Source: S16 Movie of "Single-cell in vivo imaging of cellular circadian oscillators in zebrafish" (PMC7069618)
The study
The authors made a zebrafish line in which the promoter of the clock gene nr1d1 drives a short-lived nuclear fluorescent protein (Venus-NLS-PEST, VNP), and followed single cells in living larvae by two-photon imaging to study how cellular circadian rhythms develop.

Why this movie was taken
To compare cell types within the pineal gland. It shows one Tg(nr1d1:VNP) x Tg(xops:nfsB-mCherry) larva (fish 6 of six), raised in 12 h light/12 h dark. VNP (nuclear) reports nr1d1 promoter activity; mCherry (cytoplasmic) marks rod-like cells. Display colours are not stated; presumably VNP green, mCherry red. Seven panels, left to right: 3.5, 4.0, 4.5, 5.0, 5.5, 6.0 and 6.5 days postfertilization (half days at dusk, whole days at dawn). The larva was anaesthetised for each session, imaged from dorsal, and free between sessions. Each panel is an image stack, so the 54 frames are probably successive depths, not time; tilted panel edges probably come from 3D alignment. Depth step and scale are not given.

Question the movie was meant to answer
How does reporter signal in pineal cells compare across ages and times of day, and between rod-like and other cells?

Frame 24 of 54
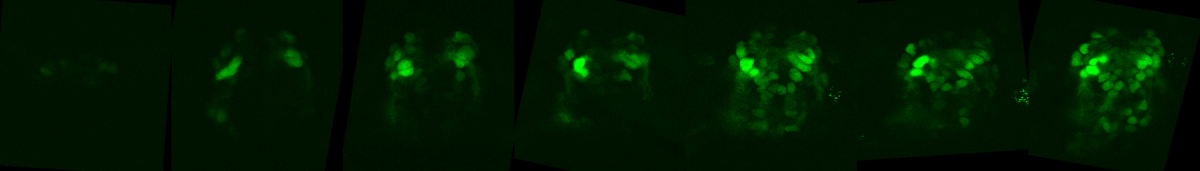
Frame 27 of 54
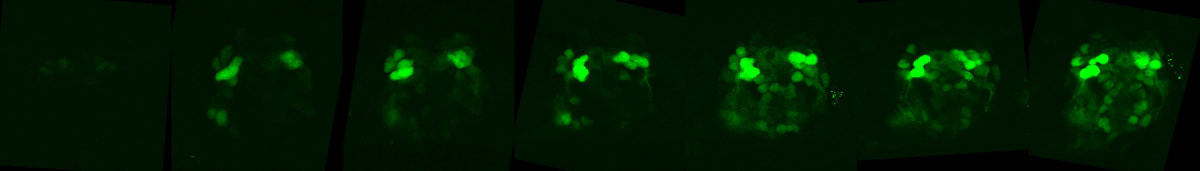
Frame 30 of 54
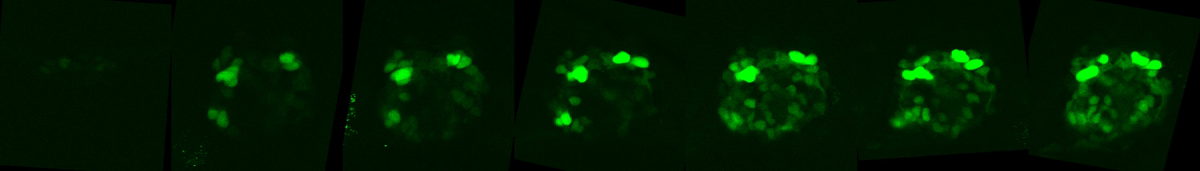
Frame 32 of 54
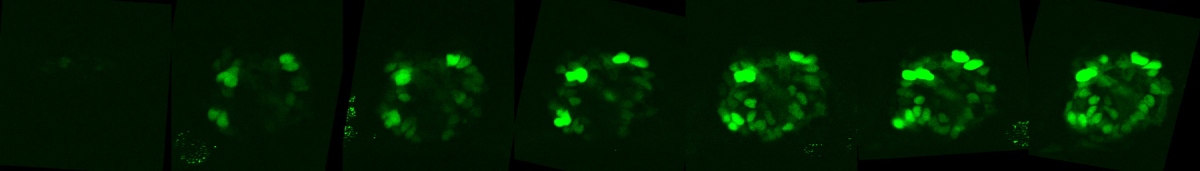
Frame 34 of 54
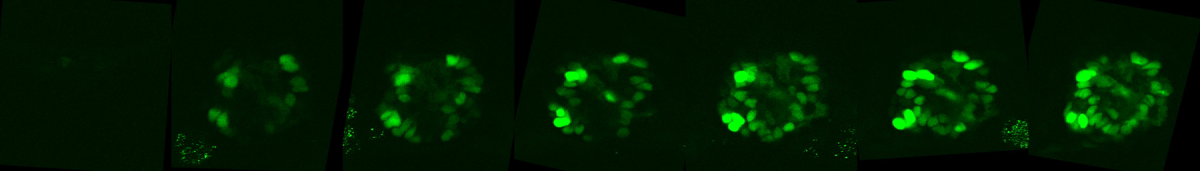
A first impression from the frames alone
A small, spatially patterned set of high-output cells is prominent before most of the ring is detectable. Seen: at 4.0 days the flank groups dominate and most of the ring is missing. Strong nuclei recur at nearly the same places at every later age while moderate nuclei fill in around them. Random variation between equivalent cells would not be expected to keep this pattern. Known: the pineal contains photoreceptors and projection neurons. Inference: this may be an early-maturing cell type with a high nr1d1 baseline; paired flank positions and strands make projection neurons one candidate, but no marker shows this.

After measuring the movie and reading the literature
Early-bright pineal clock-reporter cells are probably mostly rod-like
In young zebrafish, a few cells of the light-sensing pineal gland show a clock-gene reporter strongly before their neighbours catch up; the source paper already plots such cells and ties many of them to a rod-like type, though no cell in this movie could be typed.

The pineal gland of a zebrafish larva is a ring of light-sensing cells, each with its own clock. In this movie a few nuclei glow strongly at 4.0 days while the rest are faint. The first reader asked whether they are an early-maturing class, perhaps projection neurons.

The deciding test, matching each bright nucleus to a cell-type marker, cannot be run: the movie carries no visible mCherry. So none of the six brightest nuclei was typed, and what follows on identity is inference.

What is seen: bright nuclei tend to stay bright. Reading 69 nuclei at exact positions, 5 of the 6 brightest at 4.0 days were in the top fifth at 4.5, 6 of 6 at 5.0 and 4 of 6 at 6.5. Over four larvae the figures are 24 of 29, 26 of 29 and 15 of 29. My first, looser measurement gave 6 of 6 throughout for this fish and was too generous. In this fish a neighbour's later brightness also correlates with a cell's own at 4.0 days (0.58 against 0.80), so some of the signal is shared by adjacent nuclei. Many bright nuclei are clipped from 5.0 days.

The order of events is not shown. The 3.5 day panel of this fish is dim and misaligned. In all three other fish a ring is already visible at 3.5 days, at dusk; by the 4.0 day dawn only 99 of 211 other nuclei had risen, against 18 of 23 bright ones chosen at a later age. The sparse look at 4.0 days is therefore partly time of day and display contrast.

The spatial pattern is not shown to be shared. Without mirror flips, positions in four fish are no closer than chance (p 0.20). Allowing flips gives p 0.001 against random nuclei but 0.065 against rotated clusters. Paired flank groups are symmetric beyond chance in 1 of 4 glands.

The paper already reports heterogeneous onset. Its Fig 3f, from this experiment, shows rod-like cells climbing early and staying high while other cells lag and oscillate. Many of the brightest lines at 4.0 days are nevertheless non-rod, so the set is mixed. Reporter signal overlaps the photoreceptor marker aanat2 in 94%, which makes projection neurons a poor main candidate, without testing these particular cells. Rod-like photoreceptors as the largest contributor is my best reading, at about 60%. Exorhodopsin cells arising before parietopsin cells, in no special region, fit it. A transgene effect remains open.

Verdict: a real sighting, in substance already plotted in the source paper. Only a positional map would be new, and the evidence for one is weak.

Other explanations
(1) Older photoreceptors of mixed subtype, bright by maturity: about 25%. For: bright non-rod traces in Fig 3f; continuous grading. No birth-date data. (2) Projection neurons as main class, the first reader's candidate: about 5%. Against: 94% of VNP signal overlaps aanat2, a photoreceptor marker. That figure covers all cells, not the bright ones; strands at the flanks do not identify a type. No projection-neuron marker tested. (3) Dawn trough plus display contrast: real contributor to the sparse 4.0 dpf look (S15 rest rose in only 24 of 63 and S11 34 of 89 from 3.5 to 4.0), but does not explain 24 of 29 top nuclei ranking high at dusk 4.5; about 5% as whole explanation. In S16 itself the rest rose in 43 of 49, but 3.5 is misaligned. (4) Transgene position effect raising the reporter in one type: not excluded, admitted by the authors and a reviewer; not exclusive with the above. (5) Depth, drift, blur or saturation: about 5%; shifts at most 2 pixels from 4.0 on in S16, no consistent depth bias, but neighbour leakage is present.

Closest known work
PMC7069618 (opened; the source, nearest): same fish and same early high-output cells, split into rod-like and non-rod; what is left is only a map of positions, which the evidence here does not establish. PMC6372210 (opened, passages): exorh, red opsin and parietopsin photoreceptors at 48-54 hpf; exorh before parietopsin; these cells seem to occupy no specific region except that parietopsin cells are more peripheral; no clock reporter. PMC4958332 (abstract only): rods, cones and projection neurons in the pineal; no nr1d1 in the abstract. PMC4009245 (abstract only): review of pineal clock development.

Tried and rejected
Red as mCherry: no. Shared positions without flips: no. Left-right symmetry inside a gland ('paired flank groups'): S16 p 0.47, S12 0.996, S11 0.82, S15 0.047; 1 of 4, uncorrected. Common depth or front-back bias: none consistent; S15 and S11 lean one way (percentiles 2% and 0.6%), S16 and S12 do not. Positive controls: same-fish recurrence 4.0 to 5.0 found in 4 of 4 (p 0.0005 or less); planted shared positions gave 0.47-0.59 in the five printed runs, so weak sharing could be missed. First pass overstated persistence in S16 ('6 of 6 at every age'); the exact-position readout gives 4 of 6 at 6.0 and 6.5. The a check contrast of top and rest from 3.5 to 4.0 chose top at 4.0 and is biased; replaced by choice at 4.5. Dawn dip 4.5 to 5.0 in the rest: clear only in S15 (log2 -0.36); share falling 0.44, 0.38, 0.76, 0.53 in S16, S12, S15, S11. A check mislabelled S15 as 'DD3'; corrected in a check.

